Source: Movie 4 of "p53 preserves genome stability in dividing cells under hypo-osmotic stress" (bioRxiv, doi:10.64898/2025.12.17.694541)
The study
The authors keep cultured human RPE-1 cells (hTERT-immortalized, near-diploid, non-transformed) in diluted medium for up to three days and test how lasting hypo-osmotic stress affects growth, division and p53 activity.

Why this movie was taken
It is the iso-osmotic control ("Iso": medium diluted 1:1 with PBS, about 295 mmol/kg), to be compared with cells in medium diluted 1:1 with water. Cells were seeded on circular fibronectin-coated micropatterns (8000 µm²), aiming for one cell per pattern, so that each could be followed over time. Top panel: phase contrast overlaid with H2B-mScarlet (red), which labels chromatin and was used to track nuclei. Bottom panel: p53RE (green), a p53 activity reporter in which a p53 response element from the p21 promoter drives nuclear-targeted mNeonGreen carrying a degron; brighter means more reporter protein. One image every 10 min for 72 h with a 40× objective; clock printed as h:min:s. Scale bar 50 µm.

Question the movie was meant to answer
Under iso-osmotic conditions, how do the nuclei and the p53 reporter signal of a seeded cell and any descendants behave over three days?

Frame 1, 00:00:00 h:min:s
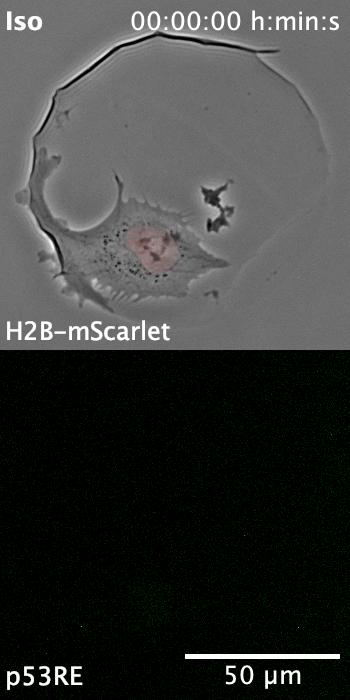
A single RPE-1 epithelial cell has the adhesive island to itself, so any nuclei that appear later can probably be traced back to it. Its integrins grip fibronectin and its actin cytoskeleton pulls against those adhesions, but the cell cannot spread far beyond the circle. Here it covers only part of the island, sending one arm along the rim and tapering to a point on the opposite side; its concave edges and short spikes suggest tension between anchored sites.

The cell is in interphase: H2B-mScarlet fills one smooth oval nucleus, with dark nucleoli inside, and phase-dark granules, probably lysosomes or other vesicles, cluster around it. One image cannot tell G1 from S or G2.

In unstressed cells, MDM2 keeps p53 scarce by driving its degradation. DNA damage, an overlong mitosis or other stresses stabilise p53, which then induces p21 and can halt the cycle. The p53RE reporter reads that transcriptional output, and its degron lets the signal fall when output drops. Reporter signal at the nucleus is now barely above background, so p53 output is low. This iso-osmotic control asks how p53 and division behave over three days when nutrients are diluted but osmolality is kept normal.

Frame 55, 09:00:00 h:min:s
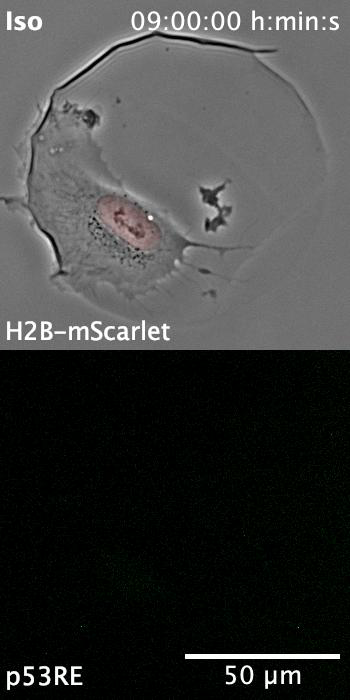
The cell has stayed in interphase and spent these nine hours migrating, crossing one half of the island and turning back at its edges. It moved away from its starting rim to the opposite side by 3 h, was back by 4.5 h, crossed again by 7.5 h and has now returned. A broad lamella fills out against the rim, while thin strands trail behind the nucleus, probably retraction fibres still held by old adhesions.

In migrating cells, Rac and Arp2/3 drive actin-based protrusion at the front while myosin II contracts the rear. Where fibronectin ends, a protrusion gains little new adhesion, so the front probably stalls and a new one forms elsewhere. Here only a thin process reaches past the rim.

A single smooth nucleus with visible nucleoli shows that no division has been completed. The p53RE signal remains barely above background, so neither confinement nor repeated repolarisation has detectably raised p53 output.

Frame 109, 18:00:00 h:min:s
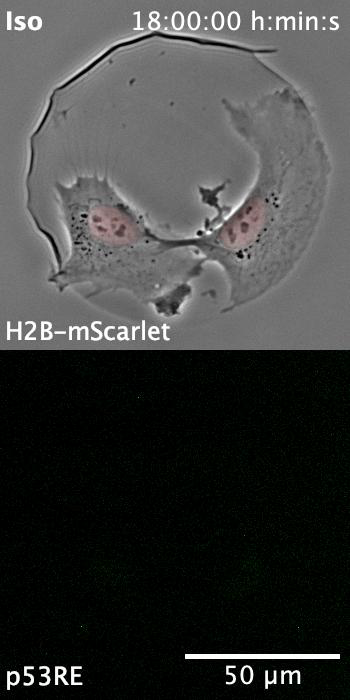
The cell has divided, and its two daughters now share the island. It was still in interphase at 12 h, with one large nucleus. Its chromatin had condensed by 12:20, a metaphase plate stood at 12:30–12:40, and by 12:50 the chromosomes had separated and a furrow had cleaved the cell. Checkpoint satisfaction therefore took only about half an hour. Both daughters had already flattened by 13:10, as integrin adhesions regrew. As they pulled apart, one briefly rounded again at 13:20–13:30, probably losing adhesion while its sister spread away, and then re-flattened.

The daughters then travelled almost once around the rim, together in one direction, and now lie apart, joined by a thin strand. This could be a cell–cell contact under tension or a remnant of the cytokinetic bridge; the image cannot tell.

In other RPE-1 work, most cells that spent more than about 60 min in mitosis arrested in the next G1 through p53 [PMC11821534], and prolonged mitosis signals to p53 through 53BP1 and USP28 [PMC4946878]. This one, about 40 min from condensed chromatin to re-forming nuclei, was shorter, and p53RE stays barely above background in both nuclei, with no sustained rise. That is consistent with p53 remaining low after a normal division, though arrest cannot yet be excluded.

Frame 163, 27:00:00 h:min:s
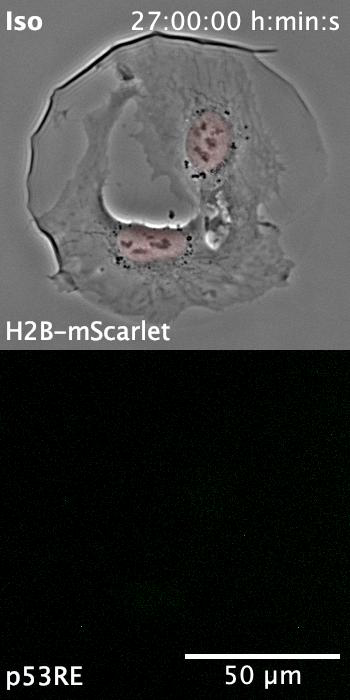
The daughters are now growing through interphase while they circle the island together. Their nuclei are roughly a third larger in outline than at 18 h, and the cells cover more of the fibronectin. Nuclear import and chromatin decompaction, with DNA replication if S phase has begun, would enlarge the nuclei, though cell flattening also widens their outline. Growth alone cannot exclude arrest.

Both cells moved mainly in one rotational sense, stalled and partly reversed between about 22.5 and 24.5 h, and resumed the original sense from about 25 h. Sister cells confined together often circulate this way, probably because contact suppresses protrusion where they meet and favours Rac-driven lamellae on the outer sides. One nucleus is now elongated along a smooth concave free edge, suggesting compression by contractile actin arcs there.

At 24 h a wide gap opened between the cell bodies, crossed only by fine fibres, while their lamellae still met near the rim. The earlier thick strand has therefore gone, but a fine fibre could be a retraction fibre or a last bridge remnant, so abscission cannot be timed here. They have since drawn close again.

About 14 h after division, p53RE shows no sustained rise in either nucleus. A slight brightening at 22–25.7 h is shared by the empty field, so it is not p53-driven. Nothing points to p53-driven p21 induction.

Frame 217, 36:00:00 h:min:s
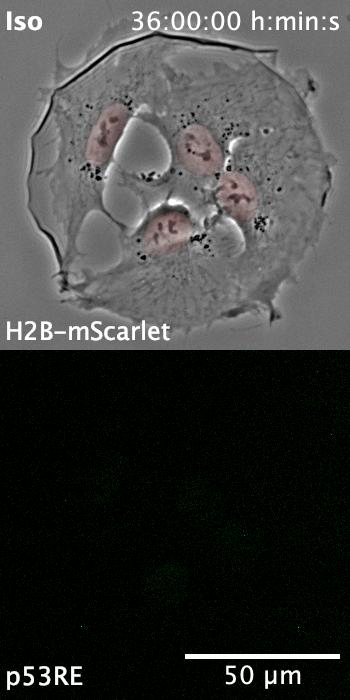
Both sisters have divided again, so four granddaughters now share the island. The first sister finished segregation by 28.5 h, when two small nuclei lay beside the other sister's single large one. The second followed by 30 h. Nuclei just out of mitosis are small and speckled, probably with chromatin still decondensing, and later become smoother and larger. Counted from the first division, the two cycles lasted roughly 14–18 h. The large nuclei at 27 h were therefore probably in late S or G2, and the arrest I had left open is ruled out for both sisters.

The four cells first stayed together on part of the rim and shifted around it, then spread over most of the fibronectin by 34.5 h. They now ring cell-free gaps whose smooth concave borders suggest contractile edges, with their lamellae facing the rim.

p53RE is faintly visible at some nuclei, most clearly one, but stays near background with no sustained rise. Low p53 output thus accompanies a second round of division; whether all four granddaughters keep cycling is still open.

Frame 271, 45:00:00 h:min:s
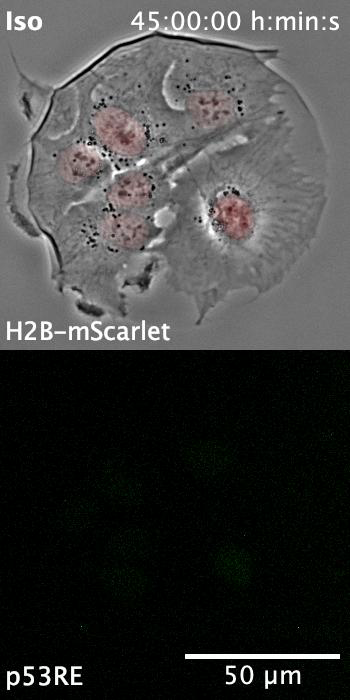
At least two of the four granddaughters have completed a third round of division, so the single founder now has six descendants. From 37.5 to 42 h all four were in interphase, closing the earlier gaps and packing most of the island, with phase-bright ridges where cell edges met. By 43.5 h one had rounded up, its H2B-mScarlet compacted into an irregular bright mass, as in prometaphase or metaphase. Ninety minutes later there are four small, speckled nuclei, so that cell finished and another entered and left mitosis within the same window. These cycles lasted roughly 13.5–18 h, much like the previous one.

Of the two probably undivided cells, one keeps a large interphase nucleus. The other has brighter, coarser chromatin and a thickened body but a still-spread lamella, so it is probably in late G2 or prophase.

p53RE stays near background, only faintly higher at this condensing nucleus, where cell thickening could concentrate reporter. Both divisions were quick enough (under 3 h and under 90 min) that nothing points to p53-driven arrest.

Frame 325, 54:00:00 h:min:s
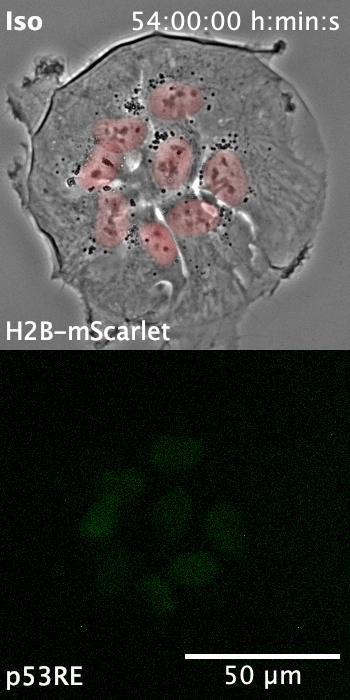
All eight great-granddaughters of the founder now share the island, because the last two granddaughters divided soon after 45 h. Both rounded up at 45:30, cleaved by 45:40 and 45:50, and left a wide bare gap that spreading neighbours and daughters closed within about 40 min. The four third-round divisions thus fell within little more than 2 h, so the lineage is still fairly synchronous. No further division appears by 54 h, which is unremarkable for cycles of roughly 14–18 h.

The cells still change neighbours within a nearly closed sheet, with bright ridges at their contacts. Nuclei now gather inward, leaving broad lamellae toward the rim.

p53RE becomes visible in most nuclei from about 50 h, unevenly, but much of this is shared: H2B-mScarlet and the empty fibronectin brighten over the same hours. Compared with an equally bright field at 38–40 h, nuclear p53RE is about 1.8-fold higher and H2B-mScarlet about 1.5-fold. Crowding may therefore be making nuclei taller and concentrating both signals, with at most a small rise in p53 output. Whether that delays the fourth round is still open.

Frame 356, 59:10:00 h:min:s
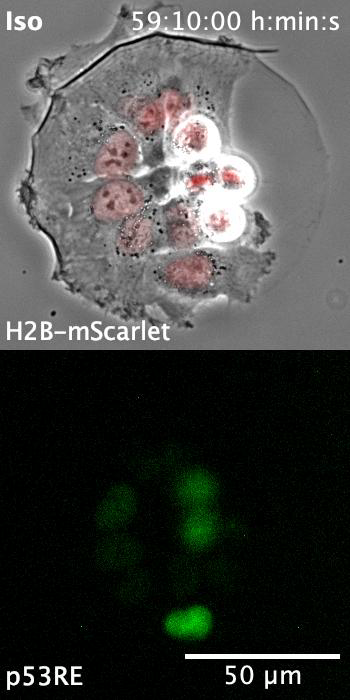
The fourth round of division is under way, even as p53 output climbs in two cells. By 55:40, p53RE clearly stands out in two of the eight nuclei and strengthens to 58:20, while the rest stay dim and the background does not rise. This selectivity argues against a shared cause such as crowding or nutrient depletion, as all eight share island and medium. Endogenous replication damage is a likelier guess; in other unperturbed RPE-1 cultures, damage arising in S phase raises p53-dependent p21 in G2 of some mothers [PMC5364389].

At 58:20 one dim cell had lost its nuclear envelope and congressed its chromosomes, while another had granular, prophase-like chromatin. Both were in anaphase by 58:40, and small paired nuclei now mark their daughters. At 59:10 four rounded bodies with compact chromatin cluster where retracting cells have bared fibronectin. Two adjacent ones carry strong p53RE: one high-reporter cell dispersed its reporter at 58:50 and formed a metaphase plate at 59:00, so p53 output at that level did not block its entry into mitosis or anaphase. The other high-reporter cell keeps its signal in one nucleus with coarsening chromatin, perhaps approaching prophase. These cycles took roughly 13–16 h, so no slowing is evident in the cells dividing now.

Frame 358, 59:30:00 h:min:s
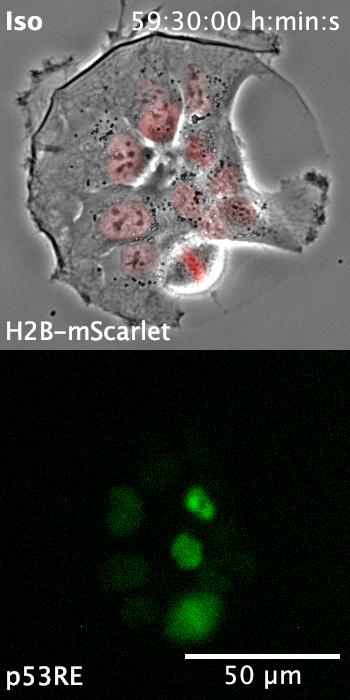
The second high-reporter cell has now entered mitosis too, confirming that its coarsening chromatin at 59:10 marked prophase. Its p53RE filled the nucleus then; by 59:20 it had spread through the cell around condensed chromatin, so the nuclear envelope had broken down and the nuclear-targeted protein had leaked out. The dimmer signal therefore mostly reflects dilution, not a fall in p53 output. By 59:30 the cell has rounded up and microtubules have probably pulled its chromosomes into the metaphase plate. This level of p53 output did not stop G2-to-M entry; whether the cell completes division is open.

Meanwhile the four rounded daughters flattened within ten minutes. The two bright ones drew p53RE back into compact nuclei by 59:30, showing renewed nuclear import and supporting their origin from one high-reporter mother. They inherit her reporter, so their brightness need not mean new p53 activity. About twelve chromatin masses suggest four fourth-round divisions so far, and a spreading cell, probably a daughter, is reclaiming bare fibronectin.

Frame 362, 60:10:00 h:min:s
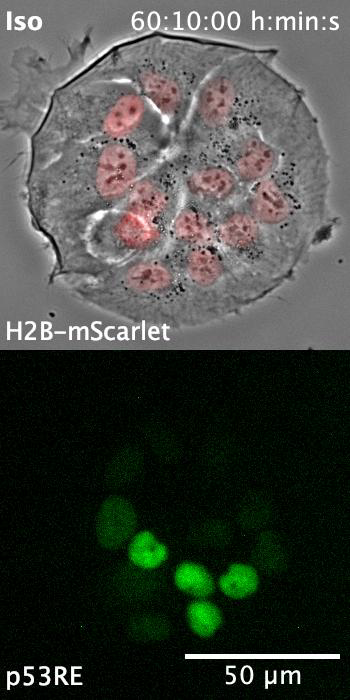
The second high-reporter cell has completed division, so p53 output at this level blocked neither mitotic entry nor exit. Its metaphase plate split and the cell cleaved into two rounded daughters by 59:40. Nuclear-envelope breakdown to anaphase took at most about 30 minutes, so the mitotic-delay route to p53 looks unlikely here. The reporter was still diffuse in both daughters, then refilled one nucleus by 59:50 and the other by 60:00 as import resumed and they flattened.

The island now holds four bright nuclei, probably two sister pairs carrying their mothers' reporter. In other cultures, inherited p53 and p21 can push daughters into quiescence; whether these cycle again is open.

A dimmer neighbour, with coarse chromatin at 60:00, has rounded up by 60:10. Its chromatin is compacted and its faint p53RE dispersed, as in prometaphase. Thirteen chromatin masses fit five completed fourth-round divisions. Spreading cells have meanwhile covered the bare fibronectin by 60:00, restoring a nearly continuous sheet.

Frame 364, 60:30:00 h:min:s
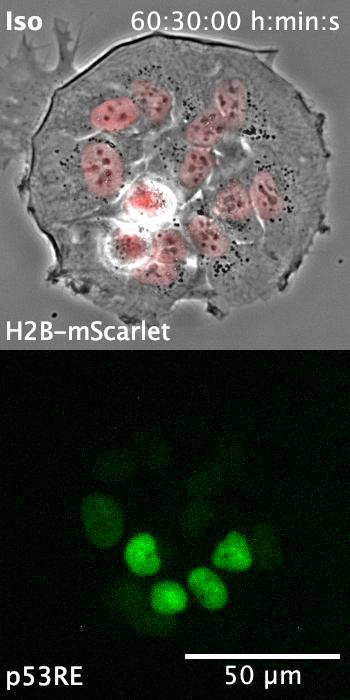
A sixth fourth-round division has taken place, and quickly. The dim cell that was in prometaphase at 60:10 had aligned its chromosomes into a metaphase plate by 60:20. By 60:30 two rounded bodies with compact chromatin lay on either side of that plate's former position, so anaphase and at least most of cleavage took under ten minutes. Its spindle assembly checkpoint was evidently satisfied promptly.

One new daughter overlaps a high-reporter nucleus in projection. Its neighbour's p53RE stays sharply nuclear, so that brightness belongs to the interphase cell beneath or beside it, not to the dividing one. Counting this hidden nucleus gives about fourteen descendants, leaving two fourth-round cells undivided. They are probably the two with large, smooth nuclei, one carrying intermediate p53RE.

The four bright daughters keep their reporter in nuclei with increasingly clear nucleoli. With no obvious loss over 20 minutes, inherited protein and continued p53 output cannot be separated. The sheet has meanwhile pulled in along part of the rim.

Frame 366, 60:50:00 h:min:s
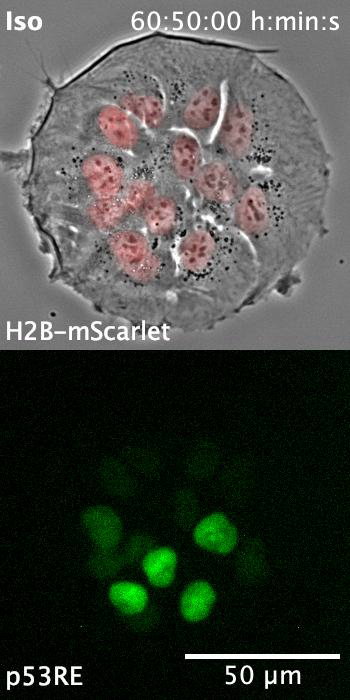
The sixth fourth-round division is now complete: its two daughters have exited mitosis and rejoined the sheet. Both were rounded and compact at 60:30, had lost their bright rims and flattened by 60:40, and by 60:50 lie side by side with pale, speckled nuclei, as chromatin decondenses and integrin adhesions probably re-form. Faint p53RE has gathered in both nuclei, so import has resumed, but it stays far below the four bright ones. That quick division therefore left no visible burst of p53 output.

The bright nucleus that one daughter overlapped has slid clear, confirming it belongs to a separate interphase cell. All fourteen descendants can now be counted. The two probably undivided cells, including the intermediate-p53RE one, still show smooth nuclei with clear nucleoli, so neither has entered mitosis.

The four bright nuclei show no clear decline, leaving inherited reporter and fresh synthesis unresolved. Spreading cells have also closed the notch at the rim, probably by lamellipodial advance over freed fibronectin.

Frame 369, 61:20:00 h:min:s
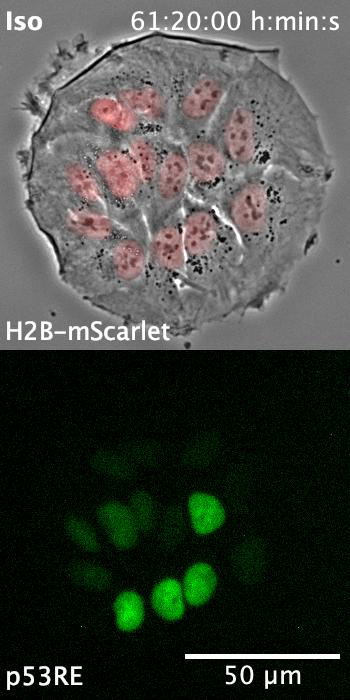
The intermediate-p53RE cell, one of the two not yet through a fourth division, is probably nearing mitosis. Its nucleus showed clear dark nucleoli at 60:50, but by 61:20 it is large, with bright, grainy H2B-mScarlet and indistinct nucleoli, as expected when CDK1 and condensins begin compacting chromatin and nucleoli disassemble. p53RE still outlines the nucleus, so the envelope has not broken down. Its slight dimming is too small to read as a fall in p53 output. The other candidate has a brighter, newly folded nucleus, but overlap with a neighbour prevents staging it. All fourteen nuclei are still present, so no division was completed.

Meanwhile the recent daughters crawl past their siblings and spread apart. A dim nucleus slips past a bright one to its other side, and three of the four high-reporter nuclei now line up near the rim, two almost touching. Those four stay bright with visible nucleoli, consistent with interphase. Over 30 minutes the degron has brought no obvious loss, so slow decay of inherited reporter and ongoing synthesis both remain possible.

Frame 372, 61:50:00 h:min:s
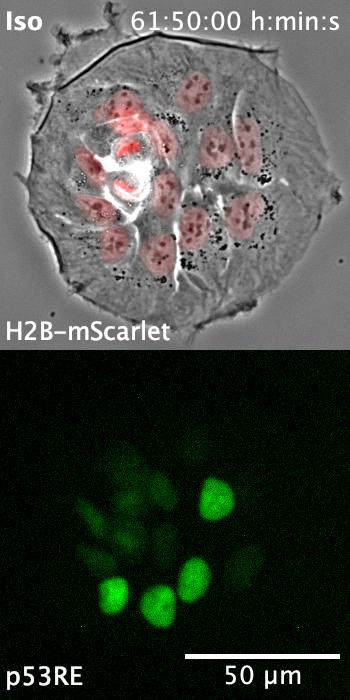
The intermediate-p53RE cell has gone through mitosis, the seventh fourth-round division, confirming the prophase reading at 61:20. By 61:30 its p53RE had spread out of the nucleus and its chromatin lay in a loose ring, so the envelope had broken down and the cell was in prometaphase. By 61:40 it had rounded up with chromosomes on a metaphase plate. By 61:50 two rounded daughters hold compact chromatin, so anaphase and at least most of cleavage took under ten minutes. Envelope breakdown to anaphase lasted at most about 30 minutes, too brief for the mitotic-delay route to p53 to be likely.

Faint p53RE lies over both daughters, but import cannot yet be separated from the thickness of rounded cells. The island now holds fifteen descendants. The last undivided candidate is probably the bright, folded nucleus still overlapping its neighbours, which shows no clear condensation.

The four high-reporter nuclei remain bright, with visible nucleoli, so the source of their reporter is still unresolved.

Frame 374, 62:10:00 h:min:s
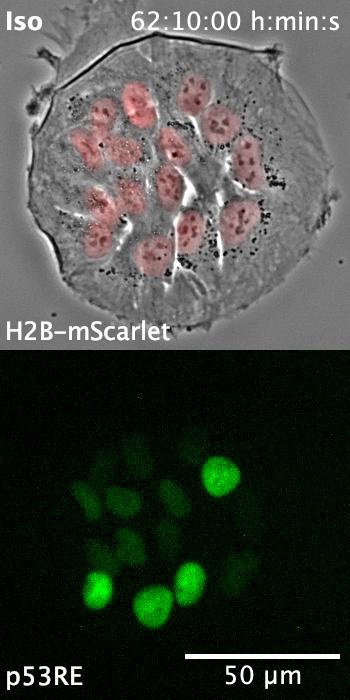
The seventh fourth-round division is complete: both daughters have left mitosis and rejoined the sheet within 20 minutes. Their bright, rounded outlines were gone by 62:00, leaving small, speckled nuclei, and by 62:10 these are paler and wider as chromatin decondenses and the cells flatten, probably while integrin adhesions re-form.

Their p53RE was diffuse at 61:50, blurred at 62:00 and now fills two sharp-edged nuclei, so envelopes have resealed and import has resumed. This settles the earlier doubt about cell thickness. The recovered signal remains far below that of the four high-reporter nuclei, so it needs only inherited reporter, not new p53 output.

The last undivided candidate has slid clear of its neighbour. Its H2B-mScarlet is the brightest among the fifteen nuclei, fitting replicated or early condensing chromatin, although folding could add to it. Its faint p53RE remains nuclear, so the envelope is intact and low p53 output is unlikely to explain its lateness.

The four high-reporter nuclei have not visibly dimmed.

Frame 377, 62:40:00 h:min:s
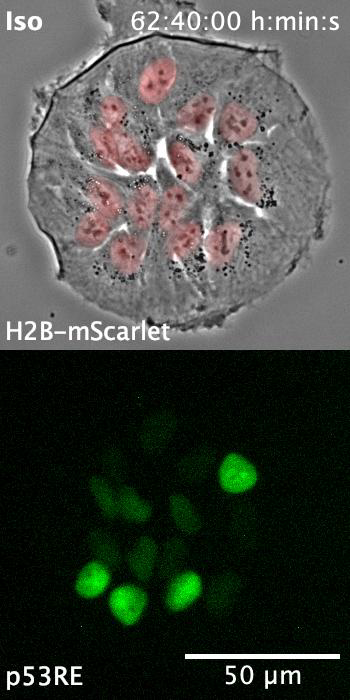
The last undivided candidate is holding in interphase rather than starting mitosis. Its folded nucleus has smoothed into a large oval with distinct dark nucleoli, while the cell moved outward toward the rim. This argues against the early condensation I considered at 62:10; folding probably added to its H2B-mScarlet brightness. It may be in S or G2, and its faint nuclear p53RE still gives no sign that p53 is holding it back. All fifteen nuclei remain.

The outer cells now circulate in one rotational sense, as the two sisters did earlier, with nuclei around the ring shifting the same way while inner neighbours reshuffle. Contacts probably align their front–rear polarity, letting Rac-driven protrusion cooperate along the confined edge.

The four high-reporter nuclei remain bright about three hours or more after their divisions. Many degron-tagged fluorescent proteins lose half their signal within a few hours, so this increasingly favours continued p53 output, though this reporter's half-life is not given and slow decay remains possible.

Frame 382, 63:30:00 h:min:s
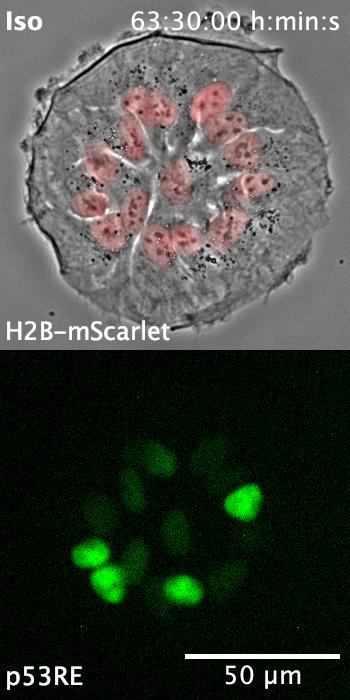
The outer cells keep circulating in the same rotational sense, and the sheet has sorted into a ring of nuclei around one central cell. Most ring nuclei, including the undivided candidate, have moved along the rim, and that candidate travelled nearly 20 µm in 50 minutes. Earlier inner nuclei have been drawn into the ring, while bright ridges at central contacts thinned, probably as cells flattened and contact tension eased. Persistent rotation supports shared front–rear polarity, with lamellae reaching the fibronectin edge and nuclei pulled behind.

No division occurred: all fifteen nuclei remain. The undivided candidate keeps bright H2B-mScarlet with visible nucleoli, so it is still in interphase and its p53RE is faint.

The four high-reporter nuclei hold their signal. One has become indented beside another that it touches, probably squeezed by its neighbours, which may locally concentrate reporter. Some intermediate nuclei look slightly fainter; if real, that would suggest degron turnover there and ongoing p53 output in the bright four, but the change is small.

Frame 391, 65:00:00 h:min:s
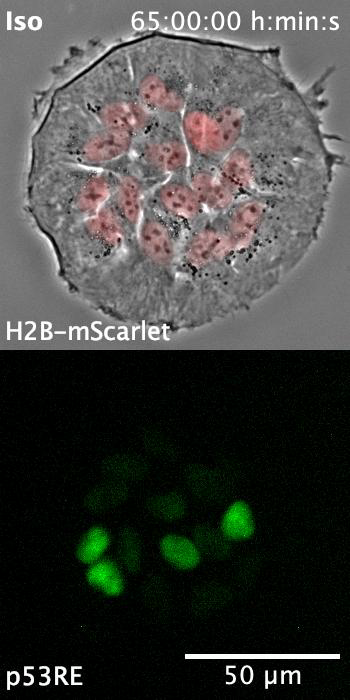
P53 output is probably holding in three of the four high-reporter cells and slipping in the one moving inward. All four bright nuclei look dimmer than at 63:30, but most of this came in one step between 64:10 and 64:20, when dim nuclei, H2B-mScarlet and the empty field darkened too; an imaging change, not reporter turnover, explains it. After the step, the three outer nuclei stay steady to 65:00. The inward-moving one falls relative to them, from near parity at 62:30–63:30 to about 70%. Since imaging affects all four alike, its p53 output has probably dropped, or its inherited reporter is decaying without replacement; flattening may contribute. Continued synthesis still best explains the steady three.

Collective rotation has slowed to near a standstill. The touching bright pair hardly moves along the rim, while other nuclei slip inward and break up the ring. Contact ridges brighten around 64:00–64:40, suggesting that shared polarity gave way to neighbour exchange.

All fifteen nuclei remain. The undivided candidate has also moved inward; its H2B-mScarlet is still the brightest and its nucleoli are now hard to see. It may be in late G2, but folding and overlap misled me before. Its p53RE stays faint, with no dispersal to signal envelope breakdown.

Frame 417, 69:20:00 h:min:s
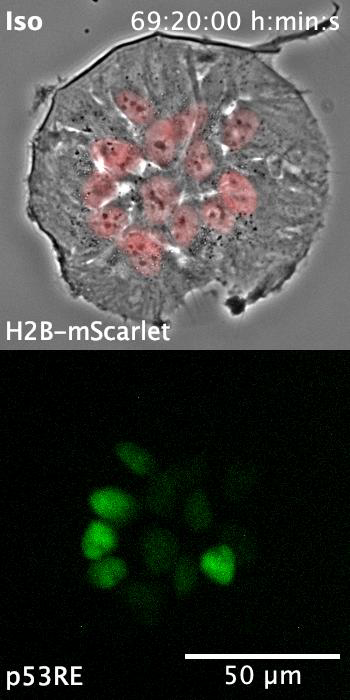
P53 output is diverging between siblings. Three of the four bright nuclei hold p53RE roughly steady, within about 15%, while the one that moved inward stays dimmer and drifts from about 70% to nearer 60% of their level. About ten hours after the fourth-round divisions, inherited degron-tagged reporter alone is unlikely to keep those three so bright, so they are probably still making it. The fading cell's p53 output has probably dropped. Meanwhile a formerly dim nucleus begins to brighten from about 68 h: its p53RE has nearly doubled, reaching about half the level of the bright three, while its H2B-mScarlet gained only about a quarter. Its narrow shape can therefore explain little of the gain, and fresh p53 output is likely.

No division is evident. The undivided candidate still has visible nucleoli, which weakens the late-G2 reading. It is now at least 23 h past its last division, yet its p53RE stays faint, so its delay lacks an obvious p53 cause.

Bright nuclei on opposite sides have shifted the same way around the island, so partial circulation has resumed. By 68:40 the sheet retracts along part of the rim, exposing fibronectin.

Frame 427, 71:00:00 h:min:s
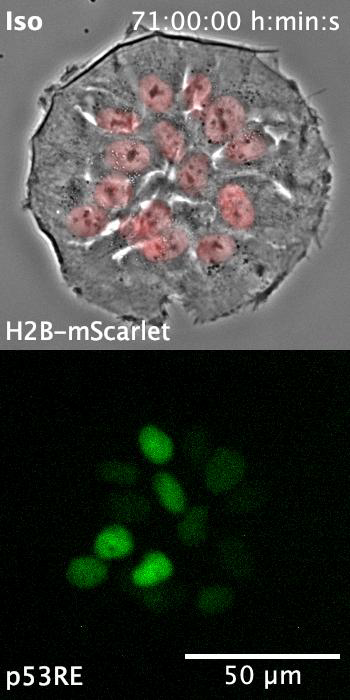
The cells are still exchanging places, so the circulation I inferred at 69:20 was not sustained. One high-reporter nucleus moved about 20 µm toward the opposite side through the island's interior, while another passed the narrow, lately brightened nucleus, overlapping it around 70:10 and ending nearer the rim. Bright ridges shift between them, probably thickened contacts under changing tension. The outer lamellae meanwhile covered most of the bare fibronectin by 69:40 and later closed a transient gap opposite.

The three bright nuclei keep their p53RE through this mixing. Their signal follows the cell rather than its place, favouring cell-intrinsic p53 output over local crowding. The fading sister stays dimmer. The narrow nucleus climbs from about half to about 80% of their level by 71:00, after the overlap has ended and with little change in its H2B-mScarlet, so rising p53 output is the likelier cause and shape a minor one.

No cell enters mitosis. The undivided candidate keeps visible nucleoli and faint p53RE. Most others are only 9–12 h past division, and earlier cycles took 13–18 h, so arrest in high-reporter cells remains untested.

